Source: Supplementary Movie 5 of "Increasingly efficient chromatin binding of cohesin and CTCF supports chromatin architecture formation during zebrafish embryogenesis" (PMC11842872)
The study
The authors image single molecules of cohesin and CTCF in nuclei of living zebrafish embryos at several early stages, to measure how they bind chromatin and how they move.

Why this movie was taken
It is an example of mobility measurement at the 64-cell stage. Wild-type (WIK) embryos were injected at the 1-cell stage with mRNA for HaloTag-Rad21 (a cohesin subunit, labelled with the dye JF549) and for eGFP-Lap2β (nuclear membrane marker). Left: single HT-Rad21 molecules. Right: the Lap2β signal. Reflected light-sheet microscope. Illumination is the long TACO scheme: single detection frames separated by dark times of about 4 s, alternating with bursts of ten continuous frames (11.7 ms each), so frames are not evenly spaced; use the printed clock (0.00 to 41.85 s). Tracks are shown only for molecules meeting the long detection definition (surviving at least two dark times), and only for their first continuous burst. The blue outline, dashed line and small blue circles are not explained in the legend; probably nuclear outline and detected spots. Scale bar 5 µm.

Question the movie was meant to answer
How much do HT-Rad21 molecules that stay detected across long dark times move at the 64-cell stage?

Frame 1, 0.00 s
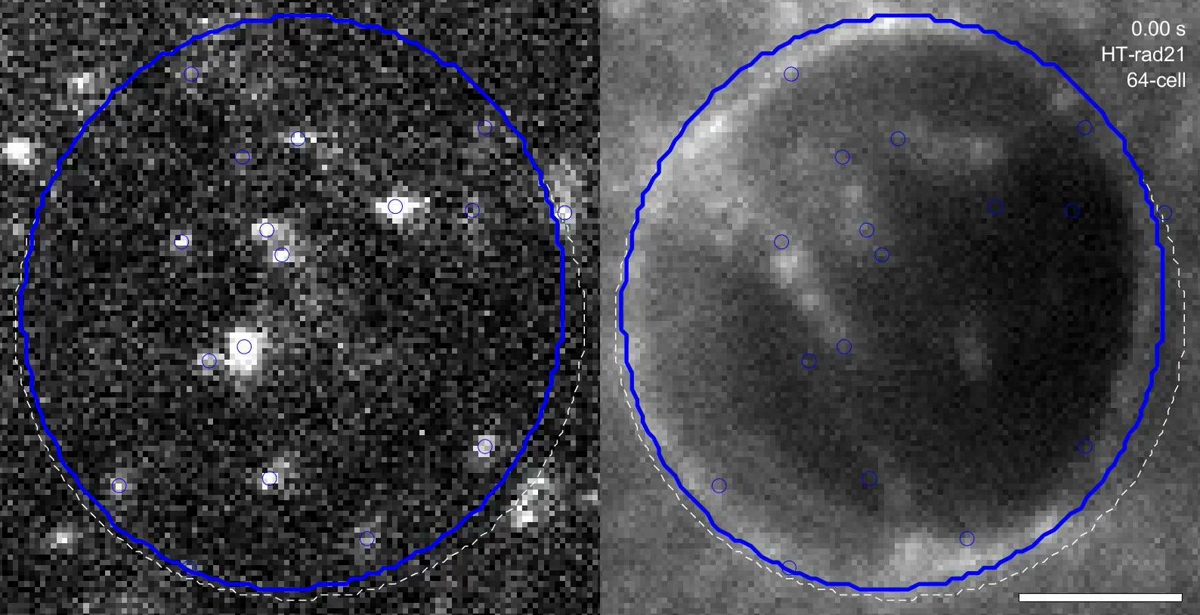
The system is one nucleus in a rapidly dividing 64-cell zebrafish embryo. Rad21 closes the cohesin ring, which in other systems extrudes chromatin loops and holds sister chromatids together after replication. CTCF can halt the extrusion. At this stage, cycles last only about 15 minutes and the zygotic genome is largely silent, so cohesin has little time to organise chromatin between mitoses.

The nucleus is in interphase: Lap2β, an inner nuclear membrane protein, forms a nearly continuous rim around a sphere roughly 17 µm across. Lap2β streaks inside are probably infoldings, or membrane left from karyomeres, the separate chromosome compartments that fuse after mitosis in these early embryos.

HT-Rad21 appears as about a dozen and a half circled detections, scattered through the interior with no obvious enrichment at the rim. Several are faint, and two are much brighter than the rest, so they may be more than one fluorophore. Spots outside the nucleus could be cytoplasmic Rad21 or background fluorescence.

One frame cannot separate chromatin-bound cohesin from slowly diffusing cohesin. Molecules redetected after successive dark times of about 4 s are probably bound, and their displacements during the ten-frame bursts will then report mostly the motion of the chromatin carrying them.

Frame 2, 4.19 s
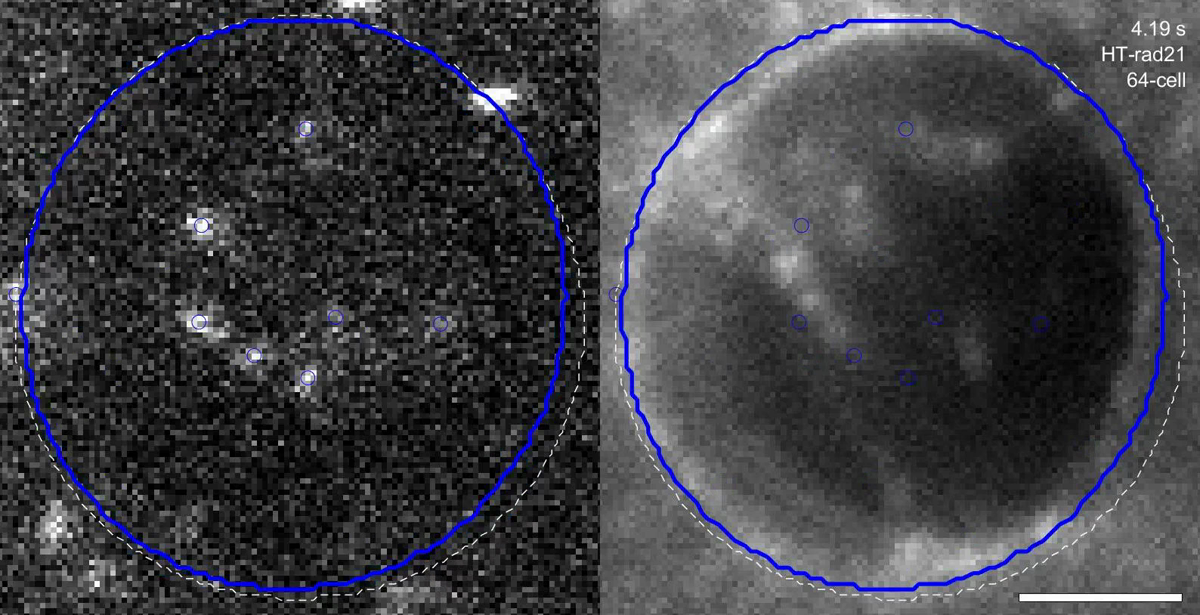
Most of the HT-Rad21 detected at the start was not held in place for about 4 s. Seventeen circled detections have fallen to eight, one of them just outside the nuclear outline, and most earlier positions are now empty. Diffusion, unbinding or movement out of the thin light sheet could each explain a loss, and so could dye bleaching or blinking.

Two spots are plausible survivors, each with a new detection about 0.4 µm away: one in the upper nucleus and one where the brightest signal was. Chromatin-bound cohesin could drift that far in 4 s, but no track is drawn, so a different molecule could have arrived. The second spot is also far dimmer, which would fit several fluorophores reduced to fewer, or a replacement.

The Lap2β rim and internal streaks look unchanged, giving no sign of mitotic envelope breakdown. That image may have been held over, so it cannot exclude small nuclear movements. A bright, uncircled body at the nuclear edge is probably a cytoplasmic aggregate or background.

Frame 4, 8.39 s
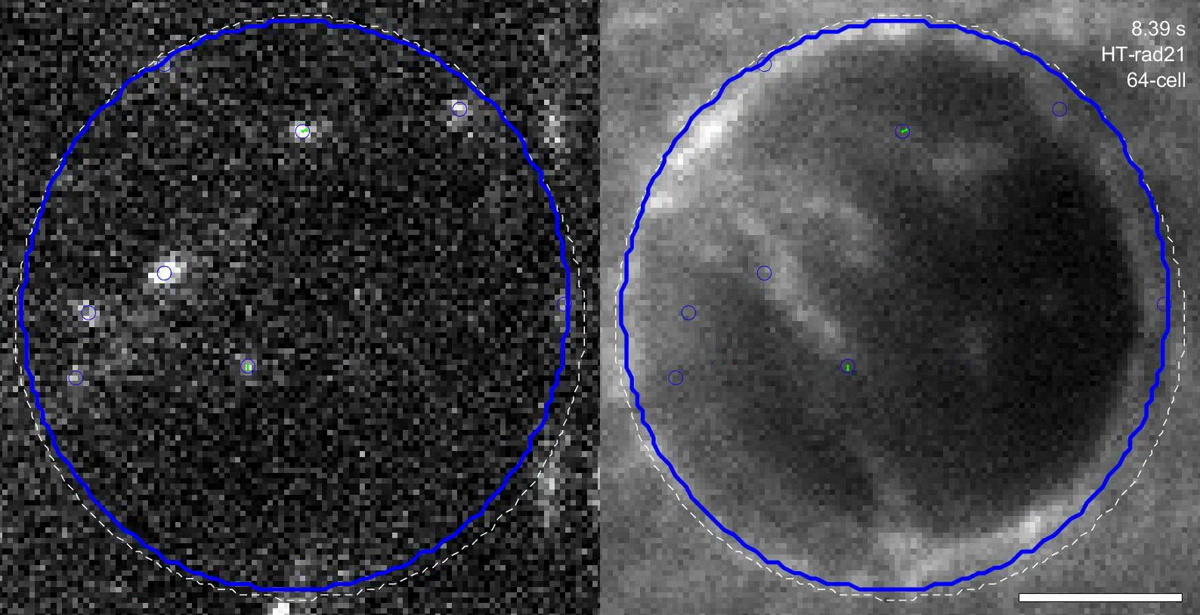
Two HT-Rad21 molecules are now tracked as long-lived detections, which supports chromatin-bound cohesin in this nucleus. One is the survivor proposed in the upper nucleus. Since the last note, both have a matching detection nearby, about 0.1 µm away for the upper one and 0.4 µm for the other, deeper one. Within the present burst each moved only about 0.1 µm in some 12 ms, partly localisation error. So little extra travel over 4 s suggests tethering to chromatin that moves within a confined space, though two steps cannot prove it.

Other Rad21 looks freer. Detections fell from about fifteen to eight or nine between consecutive frames, probably because unbound molecules diffused away or faint spots dropped below threshold. The diffuse signal fell by more than a tenth in nucleus and cytoplasm alike as continuous light began, so darkening of the dye may explain part of the loss. A bright, untracked spot shifted about 0.25 µm and smeared.

The refreshed Lap2β image shows an intact rim, consistent with interphase, while the internal membranes have changed shape or position, from remodelling, rotation or a shift in the plane.

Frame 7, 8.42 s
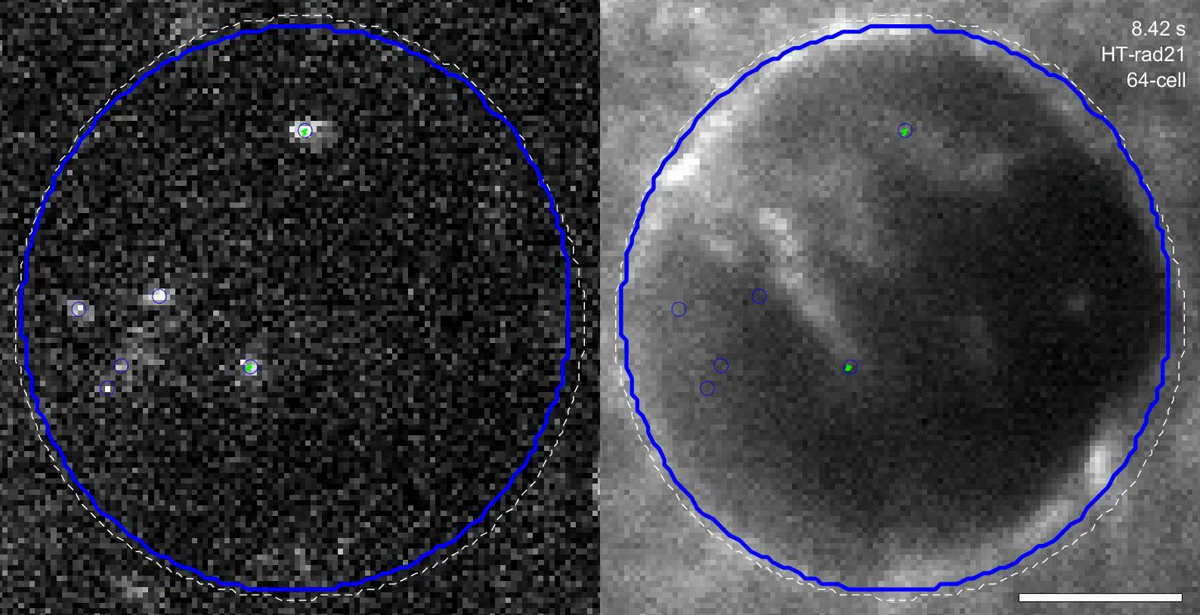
The two long-lived HT-Rad21 molecules remain held in place, as expected for cohesin bound to chromatin. Over about 35 ms each ends within roughly 0.1 µm of where it was, and its track folds into a small knot rather than heading anywhere. Steps this small are close to localisation error, so they cap the motion without resolving how chromatin moves.

Other Rad21 is more mobile or short-lived. The bright untracked signal dims sharply, and detections there end about 0.7 µm away, mostly through the first two steps, so either a molecule is moving or another replaced it. Several detections last a single frame, consistent with free diffusion out of the thin sheet or threshold noise. One spot near the rim persists, drifting about 0.3 µm, so lacking a track need not mean unbound.

The Lap2β rim persists. Its internal streak shortens too abruptly for remodelling in 12 ms, so Lap2β images probably do not share the Rad21 clock, which also weakens my earlier timing of membrane changes.

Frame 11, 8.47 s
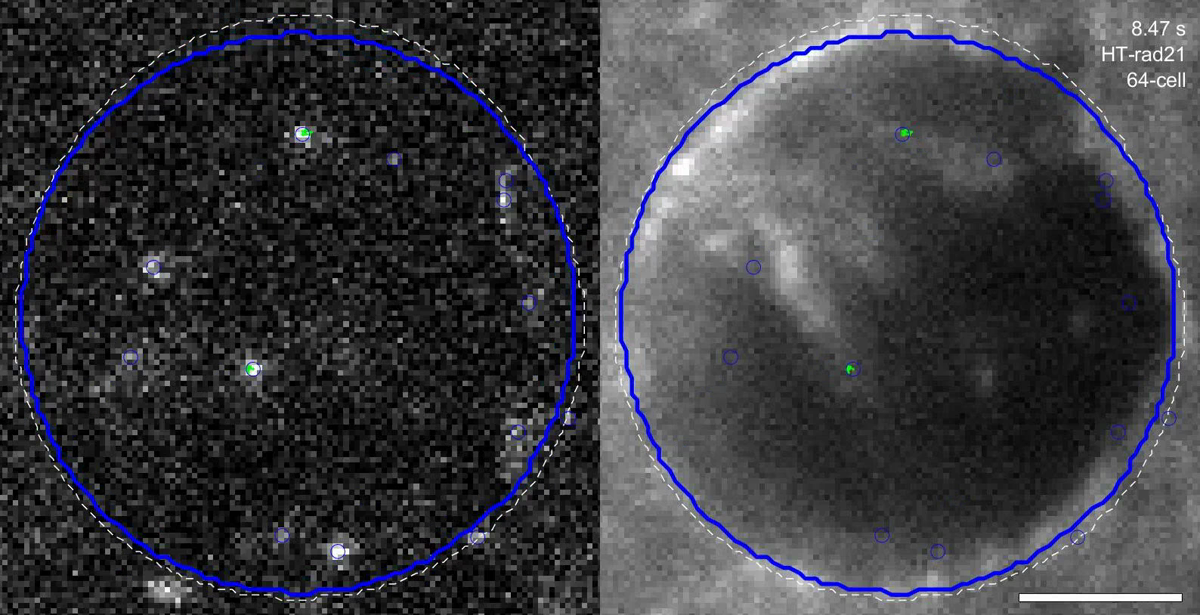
Bound and mobile Rad21 now separate more clearly. Over 47 ms each of the two long-lived molecules ends about 0.1 µm from where it was, while the untracked population largely turns over around them. If both are held by chromatin, that chromatin explores only a small space on this timescale.

An untracked spot on the opposite flank from most newcomers ends about 0.9 µm away and dimmer, mostly through one last step, so it diffused or was replaced. The rim spot I used to argue that untracked Rad21 may be bound kept wandering and has vanished, which weakens that case.

Detections rise from six to thirteen, many near the rim where few had been. Some persist for several frames, with one shifting about 0.4 µm. Free Rad21 probably diffused into the sheet, although cytoplasmic background could contribute at the edge. Abruptly refreshed Lap2β still shows a largely intact envelope.

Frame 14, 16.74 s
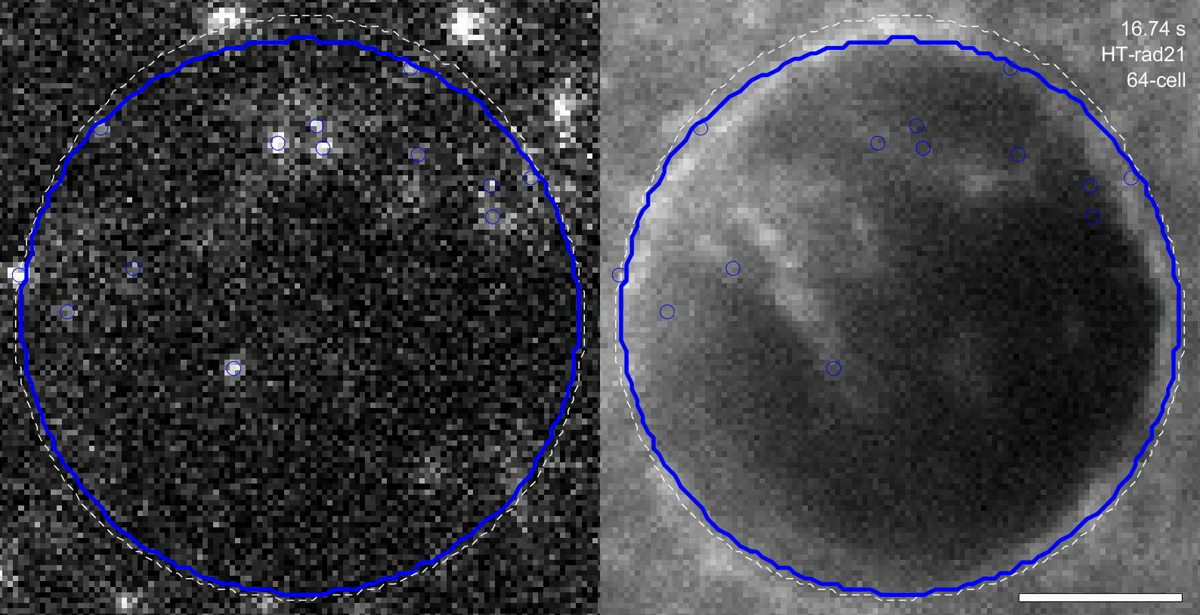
Both long-lived HT-Rad21 molecules probably stayed bound through two more dark times, carried by chromatin that wanders further over seconds than within a burst. The loss of their tracks is not unbinding, since only the first burst is drawn. At the deeper site the signal was elongated after the first dark time and fits two emitters, one within 0.1 µm of the burst position and one about 0.75 µm away. The molecule may therefore hardly have moved while another arrived beside it. A single spot then remains, about 0.45 µm from the burst position. The upper one shifted about 0.7 µm, then about 0.1 µm. They end up displaced in roughly opposite directions, so simple drift of the whole nucleus cannot explain both; local chromatin motion or replacement could. The upper identity is less secure, with two other detections now within about 1.5 µm.

Most other Rad21 turned over. The bright spot near the lower rim, steady at the burst's end, was gone 4 s later, through unbinding, bleaching or leaving the sheet.

Lap2β still shows a rim and an internal streak displaced by only about 0.2 µm, consistent with interphase and little rotation.

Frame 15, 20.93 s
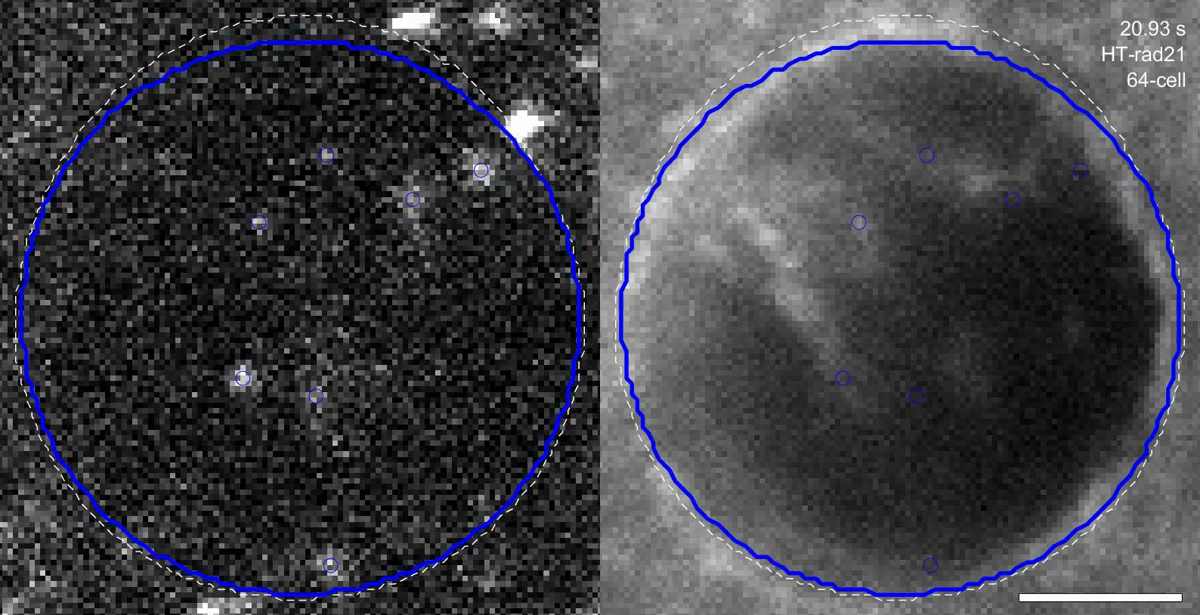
The deeper HT-Rad21 molecule probably remains bound to chromatin through another dark time: a clear detection lies about 0.4 µm from its last position, within the range it has wandered before. Dwelling this long, about 21 s if it is one molecule, would be far too long for free diffusion in so thin a sheet. Its travel has not grown steadily with time, which fits chromatin jostling within a confined space.

The upper molecule is less certain. Of the three clustered detections there, only one has a close successor, about 0.3 µm away but dimmer, so survival, partial defocus or replacement all fit. Its two neighbours have no close match and probably unbound, bleached or left the sheet.

Other Rad21 again turns over, with detections falling from thirteen to seven. Two near the upper flank are broad and diffuse, suggesting moving or out-of-focus molecules. The much brighter body just outside the envelope is probably a cytoplasmic aggregate. Lap2β appears to be the same held image, so it adds nothing about the envelope.

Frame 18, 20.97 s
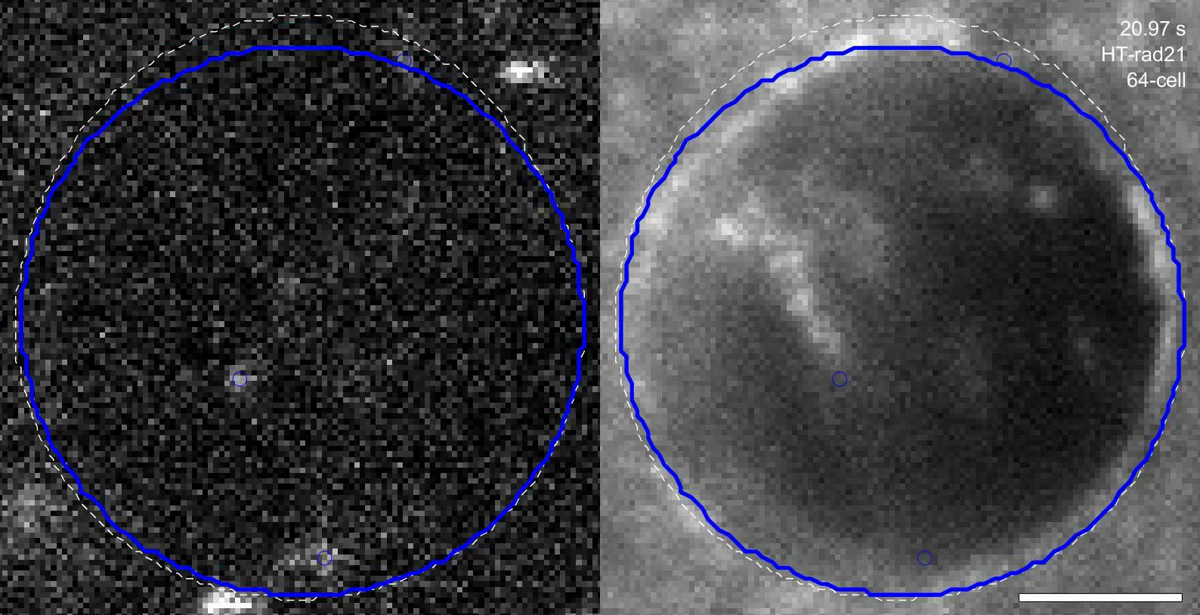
The deeper HT-Rad21 molecule still behaves as chromatin-bound cohesin: it is redetected in every frame and stays within about 0.1 µm over 35 ms. Around it detections fall from seven to three.

Near the upper flank, one Rad21 spot steps about 0.5 then 0.3 µm toward the envelope in 24 ms and is lost. Such steps suggest diffusion at several µm²/s, though this is only one short path. Its neighbour stays within about 0.1 µm for three frames, then vanishes, so it was probably briefly bound or slowed before bleaching, unbinding or leaving the sheet. The dim successor of the upper long-lived molecule lasted one frame, which weakens the case for its survival.

The bright body outside the envelope shifts about 1.7 µm, too fast for a large aggregate as I proposed; a small multi-fluorophore particle or successive molecules fit better.

Refreshed Lap2β shows an intact rim and a persistent internal membrane streak, consistent with continued interphase.

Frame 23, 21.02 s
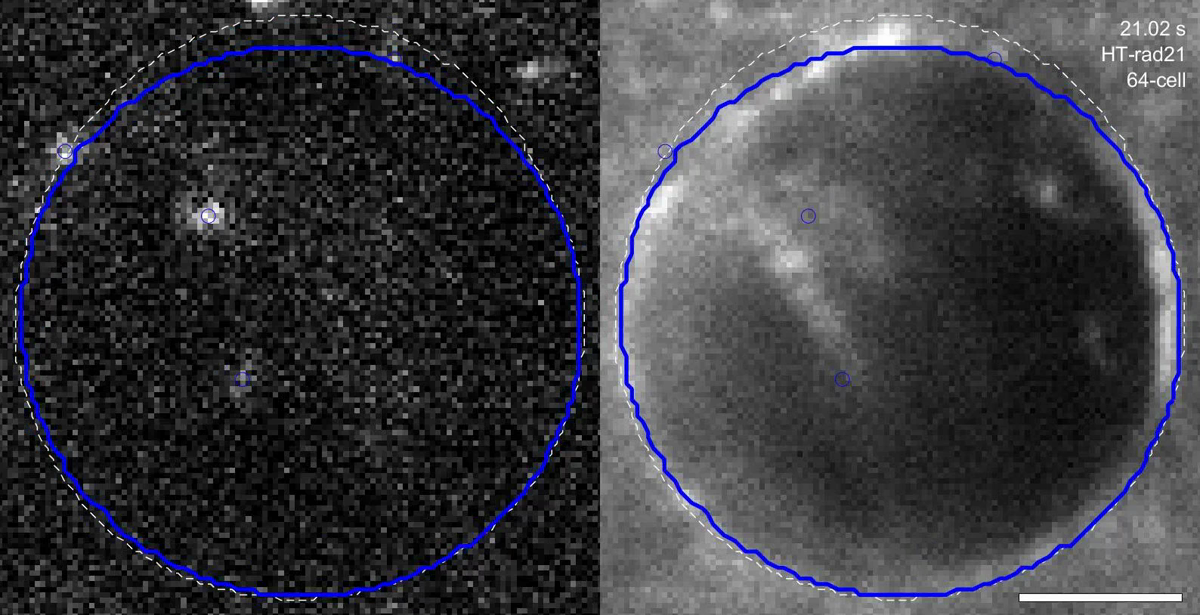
The deeper HT-Rad21 molecule still behaves as chromatin-bound cohesin: it is found in every frame and stays within about 0.2 µm over 58 ms. It ends dimmer and broader, perhaps by slipping slightly out of focus, but brightness flickers throughout.

Other Rad21 is held less firmly. A spot near the lower rim persists for five frames, wandering within about 0.3 µm, then disappears. It may have been slowed or briefly bound, though bleaching or leaving the sheet could end it equally well. Beside it, a shorter-lived spot appears to jump about 1 µm in 12 ms, from either free diffusion or replacement. The bright, broad spot now in the upper nucleus is a sudden arrival, too new to call bound.

The bright body outside the envelope now dims but stays within about 0.5 µm, so its earlier jump was not sustained and a slow particle becomes plausible again.

Refreshed Lap2β keeps its rim and internal streak, consistent with continued interphase.

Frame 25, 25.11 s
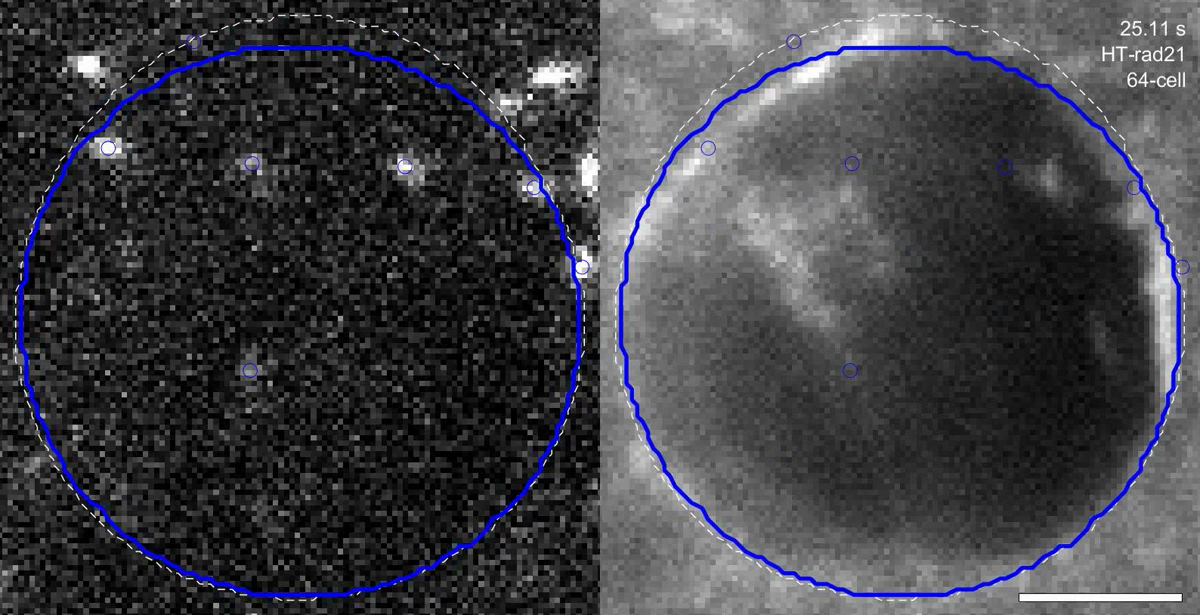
The deeper HT-Rad21 molecule has probably stayed on chromatin through another dark time, for about 25 s if it is one molecule. It is redetected roughly 0.4 µm from where the burst left it, the same range it covered in earlier dark times, which again fits cohesin on chromatin wandering within a confined space. Its signal had sharpened again in the burst's last frame, so the dimming I read as possible defocus was more likely brightness flicker.

The bright newcomer in the upper nucleus moved about 0.35 µm in its last 12 ms step and was gone 4 s later. The nearest detection is about 1.8 µm away, so it probably diffused off, bleached or left the sheet.

Detections rise from three to seven, several at the envelope, where nuclear and cytoplasmic Rad21 cannot be separated. Probably unbleached molecules diffused into the sheet during the dark.

Lap2β keeps its rim, but the internal streak is broader, with a fainter patch beside it, from slow membrane remodelling or a shift in plane.

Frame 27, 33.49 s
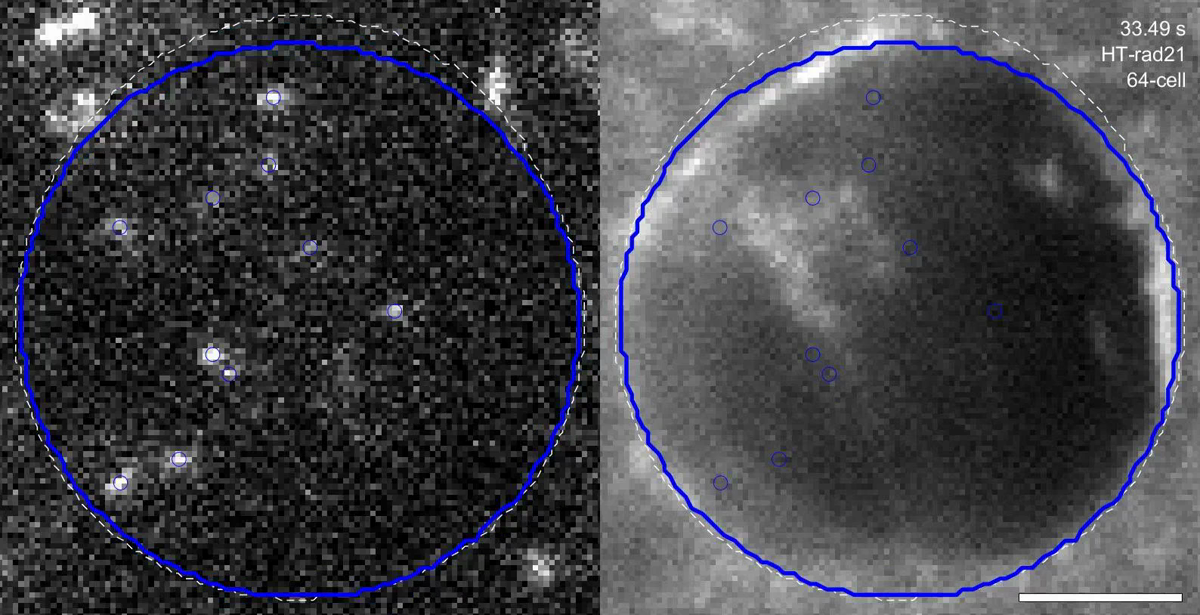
The deeper HT-Rad21 molecule probably stayed on chromatin through two more dark times, although its last step leaves some doubt. At 29.30 s it is redetected about 0.45 µm away, within its usual range. Four seconds later two detections lie nearby: a dim one about 0.9 µm away and a bright one about 1.2 µm away. Both steps exceed its earlier ones, but the dim spot lies about 0.5 µm from the molecule's average position so far and within 0.25 µm of where it was at 16.74 s. It has therefore returned to ground already explored, as expected for chromatin moving within a confined space, giving about 33 s of dwelling if it is one molecule. The bright spot lies outside that region and is more likely an arrival, though replacement of the bound molecule cannot be excluded. Close-spaced frames would help decide.

Detections fall from seven to three, then rise to ten, all inside the envelope. Apart from the deeper candidate, none has a close match across both dark times. Such swings are plausible for a few Rad21 molecules exchanging through a thin sheet, and need not mean changed binding.

Lap2β looks unchanged, probably a held image.

